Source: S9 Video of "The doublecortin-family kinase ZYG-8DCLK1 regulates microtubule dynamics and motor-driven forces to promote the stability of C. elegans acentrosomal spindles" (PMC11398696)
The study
The authors remove ZYG-8, a microtubule-associated protein, from C. elegans oocytes, which build meiotic spindles without centrosomes, and examine the effects on the spindle. ZYG-8 carries a GFP::degron tag, so auxin causes its rapid degradation.

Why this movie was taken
It is the auxin-treated member of a pair; the other was filmed without auxin. The oocyte carries the loss-of-function mutation bmk-1(ok391) (kinesin-5) and was treated with klp-18(RNAi) (kinesin-12); loss of KLP-18 was already known to give spindles with one pole. Oocytes were dissected into medium containing auxin and imaged immediately. Green is GFP::tubulin (microtubules); magenta is mCherry::histone (chromosomes). GFP::ZYG-8 itself is too dim to be seen at these settings. Single panel, spinning disk confocal, maximum intensity projection. The printed clock runs from 0.0 to 15.0 min over 31 frames, so about 30 s apart if evenly spaced (the methods state 20 s). Scale bar 5 µm.

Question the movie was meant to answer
When ZYG-8 is depleted in an oocyte lacking both KLP-18 and BMK-1 function, what happens to spindle shape and chromosome positions over time?

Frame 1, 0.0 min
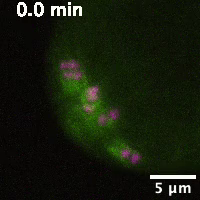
This is a meiotic spindle close to the cortex of a dissected *C. elegans* oocyte, with GFP::tubulin marking microtubules and mCherry::histone marking chromosomes. These oocytes lack centrosomes, so motors and microtubule-associated proteins must sort microtubules nucleated around the chromosomes into poles. KLP-18 normally pushes minus ends outward to make two poles. In other work, its loss leaves minus ends gathered at one pole, with the chromosomes toward the plus ends around it. BMK-1, another kinesin that can slide antiparallel microtubules apart, is also non-functional here. Removing ZYG-8 therefore asks whether it restrains or supports the array, and whether any change in shape needs these two motors.

At the start, the chromosomes are not aligned on a plate. They are strung over roughly 12 µm in an arc, mostly on the cytoplasmic side of a broad microtubule mass facing the cortex. This fits a monopolar array, though no sharply focused pole is visible and the projection hides depth. Several chromosomes are two-lobed or paired, as expected for bivalents, but separating homologs cannot be excluded. The outlying pair has microtubules on its inward side, suggesting it is still connected to the array. Auxin exposure has only just begun, so this is probably close to the pre-depletion state.

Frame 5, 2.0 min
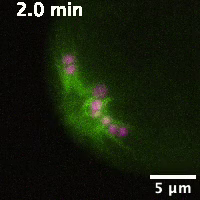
The array is drawing itself together, with no sign of splitting into two poles. The outlying chromosome pair travels about 3 µm toward its neighbours, more than half of that in the first 30 s, and joins the end of the central group. The chromosome arc shortens from roughly 12.5 to 10 µm. The pair moves with the microtubules on its inward side, supporting the earlier suggestion that it was attached to the array. Minus-end gathering, probably by dynein, could pull it in when KLP-18 and BMK-1 cannot push microtubules apart. Rotation of the array in depth could also shorten the projected arc, and may explain why the chromosomes at the other end now appear as only two lobes.

The chromosomes still lie along the cytoplasmic side of the microtubule mass. Distinct microtubule bundles now show around the central chromosomes, but they are clear only at this time point, so bundling or a focus shift could explain them. ZYG-8 is probably only partly depleted, so none of this can yet be attributed to its loss.

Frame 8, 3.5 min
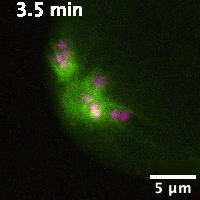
The array stops drawing together and begins to subdivide. Microtubules at one end gather into a compact mass beside its chromosomes, and the bridge to the central mass thins to a dim neck on the cortical side by 3.5 min. Four chromatin lobes, probably two bivalents, now sit on the outer side of that mass, so the two lobes seen earlier were a matter of orientation or overlap.

The pair at the other end steps outward by about 1.6 µm by 2.5 min, while the arc widens to about 11.5 µm. Its distance from the nearest central chromosome reaches about 3 µm at 3.0 min, partly because a neighbouring chromosome merges into the central group, then closes to about 2.3 µm by 3.5 min as the arc shortens to roughly 10 µm. On other klp-18(RNAi) monopoles, bivalents oscillate before they move in together at anaphase (PMC4481507), so this in-and-out movement is probably a metaphase oscillation.

With KLP-18 and BMK-1 inactive, their outward sliding cannot explain the neck. The paired no-auxin oocyte also shows separate chromosome-bearing bundles with gaps between them over these minutes, so the neck need not mean that ZYG-8 is lost. Local clustering by dynein or rotation in depth could produce it. Neither mass is clearly a focused pole, so this is not evidence of bipolarity.

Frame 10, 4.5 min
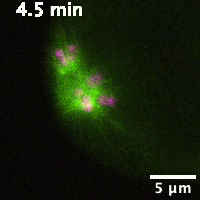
The array draws together again instead of splitting, so the subdivision was temporary. Both ends close on the central chromosomes: the arc shortens from about 10 to 9 µm by 4.0 min, then to about 7.5–8 µm by 4.5 min. The outlying pair moves in mostly during the last 30 s, while microtubules fill in the dim neck on its cytoplasmic side, reconnecting the two masses. At the far end, the four lobes reorient into what look like two side-by-side bivalents.

Tubulin also brightens around the central chromosomes and between them and the incoming pair, giving renewed support for bundling there. Chromosomes now moving in from both ends could mark the start of monopolar anaphase. In other klp-18(RNAi) oocytes, anaphase bivalents move together toward the single pole (PMC4481507), probably carried partly by dynein on the chromosomes. Minus-end clustering of the microtubules could act as well, and rotation in depth could exaggerate the shortening. The array remains broad, without a clear pole or any sign of bipolarity. The paired no-auxin array is shortening at a similar time, to about 8 µm, so this movement does not report ZYG-8 loss.

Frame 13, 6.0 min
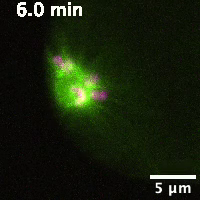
The array keeps contracting into one compact mass, and this time the inward movement is sustained: the chromosome arc shortens from about 8 to 6.5 µm, by roughly half a micron every 30 s. Both ends move toward the central chromosomes, and the cytoplasmic-side gap between the two microtubule masses fills in, so the earlier neck has not returned. The array's summed tubulin signal stays nearly constant while its area shrinks, so it brightens mainly because existing microtubules are packed closer together rather than by net assembly.

At the far end, the four lobes overlap until only an outer lobe and a broader inner one are distinct, again suggesting reorientation or rotation. The outlying pair keeps its long axis pointing into the array, and its lobes stay about 1 µm apart. That spacing does not settle the stage, because on a monopole both homologs would travel toward the same pole.

The concerted movement fits monopolar anaphase, in which chromosomes move toward the minus ends as the spindle shortens (PMC4481507). It needs neither ZYG-8 loss nor the absence of BMK-1: the paired no-auxin oocyte contracts on nearly the same schedule, and an auxin-treated klp-18(RNAi) oocyte with active BMK-1 also compacts. Other work finds monopolar anaphase unchanged without BMK-1 (PMC8963883).

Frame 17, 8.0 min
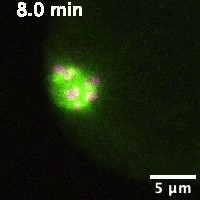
The array contracts into a compact, rounded aster about 5 µm across, which fits a monopole more clearly than the earlier broad mass did. The chromosome arc shortens from about 6.5 to 5 µm. The outlying pair moves in fastest during the first minute, then slows as it reaches the rim, while the far-end chromosomes keep drifting inward. Faint microtubules projecting beyond the far end also disappear, and the summed tubulin signal still holds steady, so close packing continues to account for the brightness.

Most chromosomes now sit around the rim, several with one lobe pointing outward, as expected if plus ends face out and minus ends gather inside. The chromosome near the middle may lie above or below the aster in projection. This is probably monopolar anaphase in progress: chromosomes moving toward the minus ends while the spindle shortens. The paired no-auxin oocyte reaches a similar rounded mass, with chromosomes spanning about 5.5 µm, at the same time, so the contraction is not an effect of ZYG-8 loss. Tubulin still forms no single bright focus.

By 8.0 min the elongated central chromatin resolves into a central body and a smaller one at the rim, about 1.4 µm apart. This could be two overlapping bivalents shifting or rotating, so it does not establish homolog separation. No second pole appears.

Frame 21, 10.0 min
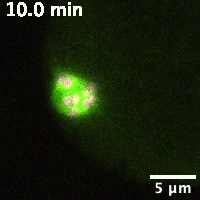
The array is now a compact monopole, and its chromosomes still move inward slowly. The chromosome span shrinks by about another half micron, and the pair nearest the cortex comes about 0.4 µm closer to the cytoplasmic-side chromosomes, while the aster stays close to 5 µm across. That cortical pair loses its protruding outer lobe between 9.0 and 10.0 min, and the outermost lobe on the cytoplasmic side settles closer to its neighbours. Continued poleward movement could do this, although tilting of the bivalents in depth could add to it.

By 10.0 min the central chromatin resolves into two lobes about 0.8 µm apart, probably a bivalent turning side-on or two overlapping ones. The spacing cannot show whether cohesion has been lost, since separated homologs on a monopole would stay on the same pole. Bright tubulin persists between it and the cytoplasmic-side chromosomes, fitting microtubules packed between them, but there is still no single focus.

The summed tubulin signal begins to fall after 9.0 min. ZYG-8 is probably substantially depleted by now, yet the aster neither spreads nor splits. At 10.0 min it looks much like the paired no-auxin aster, so no effect of ZYG-8 loss on its overall form is apparent.

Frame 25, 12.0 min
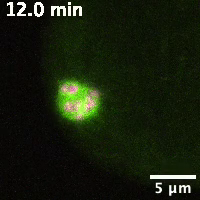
The monopole holds as one aster, but it has not yet settled: its chromosomes keep tightening while it loses tubulin. The chromosomes shift together by roughly half to three-quarters of a micron, mostly in the first 30 s. The oocyte edge moves much less, so the aster is mostly moving within the cell, with its chromosomes held by one connected microtubule array. During that shift the pair nearest the cortex also comes about half a micron closer to the cytoplasmic-side chromosomes, so slow inward movement continues.

The pair nearest the cortex shows two lobes about 1 µm apart again by 12.0 min, and the central pair has similar spacing, most simply explained by slight tilting.

Summed tubulin in the aster falls by about a fifth, and the aster shrinks slightly, to just under 5 µm across. Histone signal and cytoplasmic tubulin stay steady. Because oocyte spindle microtubules turn over within seconds (PMC8225387), bleaching should also dim the cytoplasmic pool, so net microtubule loss is the better explanation, as expected late in anaphase. The dense strip beside the central chromosomes persists without becoming a focused pole. Continued auxin exposure has produced no outward spreading, consistent with little opening force when KLP-18 and BMK-1 are inactive.

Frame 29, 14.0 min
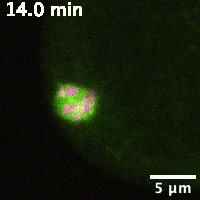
The monopole persists without reorganising, and chromosome tightening nearly stops by about 13 min. Its chromosomes drift together by about a third to half a micron while keeping their relative positions around the aster. The oocyte edge shifts too, so part of this drift is movement of the whole oocyte. The cytoplasmic-side chromosomes may sit slightly closer to the central ones, but the difference of little more than 0.1 µm is too small to count as renewed contraction.

The paired lobes keep their spacing of about 1 µm. The aster shrinks from about 4.7 to 4.5 µm in its longer dimension and loses about another fifth of its summed tubulin signal, including in the strip beside the central chromosomes. Histone and cytoplasmic tubulin remain steady, so microtubule loss explains this better than bleaching or focus. The paired no-auxin aster also loses tubulin late in its movie, so this need not result from ZYG-8 loss.

After 14 min in auxin, no second pole or outward spreading appears. By contrast, an auxin-treated klp-18(RNAi) oocyte with active BMK-1 compacts and then moves its chromosomes to opposite sides of the array within about 3–6 min. This oocyte has been compact for about as long, which supports BMK-1 as the source of the missing outward force.

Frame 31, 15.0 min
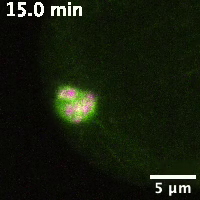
The monopole holds to the end of the movie, still about 4.5 µm across, with no second pole and no outward spreading. Within it, the central chromosome and those on the cytoplasmic side come about 0.2 µm closer over the last minute, so the gap between them is no longer clear. Tilting in depth would look the same. The lobes of the pair nearest the cortex stay about 1 µm apart. This gives no sign of homologs moving to opposite sides, although homologs that separated on a monopole would remain together. Tubulin signal falls slightly further.

Faint, straight fibres in the cytoplasm beside the aster, running roughly along the cortex, are probably cytoplasmic microtubules. One reaches the aster's edge at 15.0 min, but it is too thin and brief to count as the array reopening.

Over 15 min in auxin, the broad array and its 12 µm chromosome arc have contracted into one aster, as they do in the paired no-auxin oocyte, so the contraction itself is probably monopolar anaphase. What is missing is the reopening into two poles seen after auxin in a klp-18(RNAi) oocyte with active BMK-1. This fits BMK-1 supplying the outward force that ZYG-8 normally restrains, though depletion is not measured here.

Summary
C. elegans* oocytes have no centrosomes, so motors and cross-linkers must sort the microtubules around the chromosomes into poles. Without KLP-18, minus ends gather on one side, and here BMK-1 cannot push microtubules apart either. The array starts broad and uneven, with chromosomes strung over about 12 µm. It draws together by 2.0 min, partly subdivides at 2.5–3.5 min, then reconnects by 4.5 min. From there it contracts steadily, the chromosome span falling to about 5 µm at 8.0 min. Its summed tubulin signal stays nearly constant from 4.5 to 9 min, so it brightens by packing. Chromosomes keep tightening slowly until about 13 min. From 9 to 15 min the aster loses nearly half its tubulin signal while histone and cytoplasmic tubulin stay steady, which fits microtubule loss better than bleaching. The contraction is probably monopolar anaphase: on other klp-18(RNAi) spindles, bivalents oscillate and then move together toward the single pole (PMC4481507), with or without BMK-1 (PMC8963883). Dynein probably helps, but neither dynein, microtubule polarity nor an anaphase marker is visible. Bivalent lobes stay about 1 µm apart, which does not rule out anaphase, because both homologs would travel to the same pole. I call the end state a monopolar aster because of its shape and the known effect of KLP-18 loss; no single bright pole is ever seen.

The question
In this oocyte, the spindle does not become bipolar and the chromosomes do not spread outward. They move inward as the array compacts (0.0, 4.5 and 8.0 min), then stay in or around one rounded mass (10.0–15.0 min). The separated masses at 3.5 min are temporary. The paired no-auxin oocyte behaves much the same: its chromosome span falls from about 12 to 5.5 µm by 8.0 min, and it stays a single aster. So, when KLP-18 and BMK-1 are both missing, removing ZYG-8 has no clear effect on pole number or chromosome direction. An auxin-treated klp-18(RNAi) oocyte with active BMK-1 compacts too, by about 2 min, but then moves its chromosomes to opposite sides from about 5 min and becomes bipolar. The comparison supports BMK-1 as the outward force that opens a monopole once ZYG-8 is lost. Each condition is judged here from one or two movies, the BMK-1-active oocyte closest in shape was probably in meiosis II, depletion is not measured, and the projections hide depth.

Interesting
First, the array subdivides and rejoins between 2.5 and 4.5 min although both outward-sliding motors are inactive. Separate bundles with gaps also occur without auxin, so this is probably metaphase oscillation of chromosomes and their bundles rather than weaker cross-linking. I am moderately sure of the change in shape, but rotation could contribute. Fast three-dimensional imaging with a pole marker such as ASPM-1, with and without auxin, would test this.

Second, contraction is fastest from 4.0 to about 9 min, then slows and ends near 13 min as tubulin is lost. This fits monopolar anaphase followed by spindle disassembly. The timing is clear; the stage is inferred. Separase or ring-complex markers, and filming oocytes arrested by APC inhibition, would test it, while acute dynein depletion would test the motor.

Third, faint straight fibres appear in the cytoplasm from about 12 min, intermittently at first, and lie beside the aster by 15.0 min. They are probably cytoplasmic microtubules becoming longer, more numerous or easier to see as the spindle loses tubulin. Similar faint fibres occur in the auxin-treated oocyte with active BMK-1, so they do not depend on BMK-1 loss. My confidence is low. EBP-2 comet tracking and brighter tubulin imaging in auxin and control oocytes would test it.

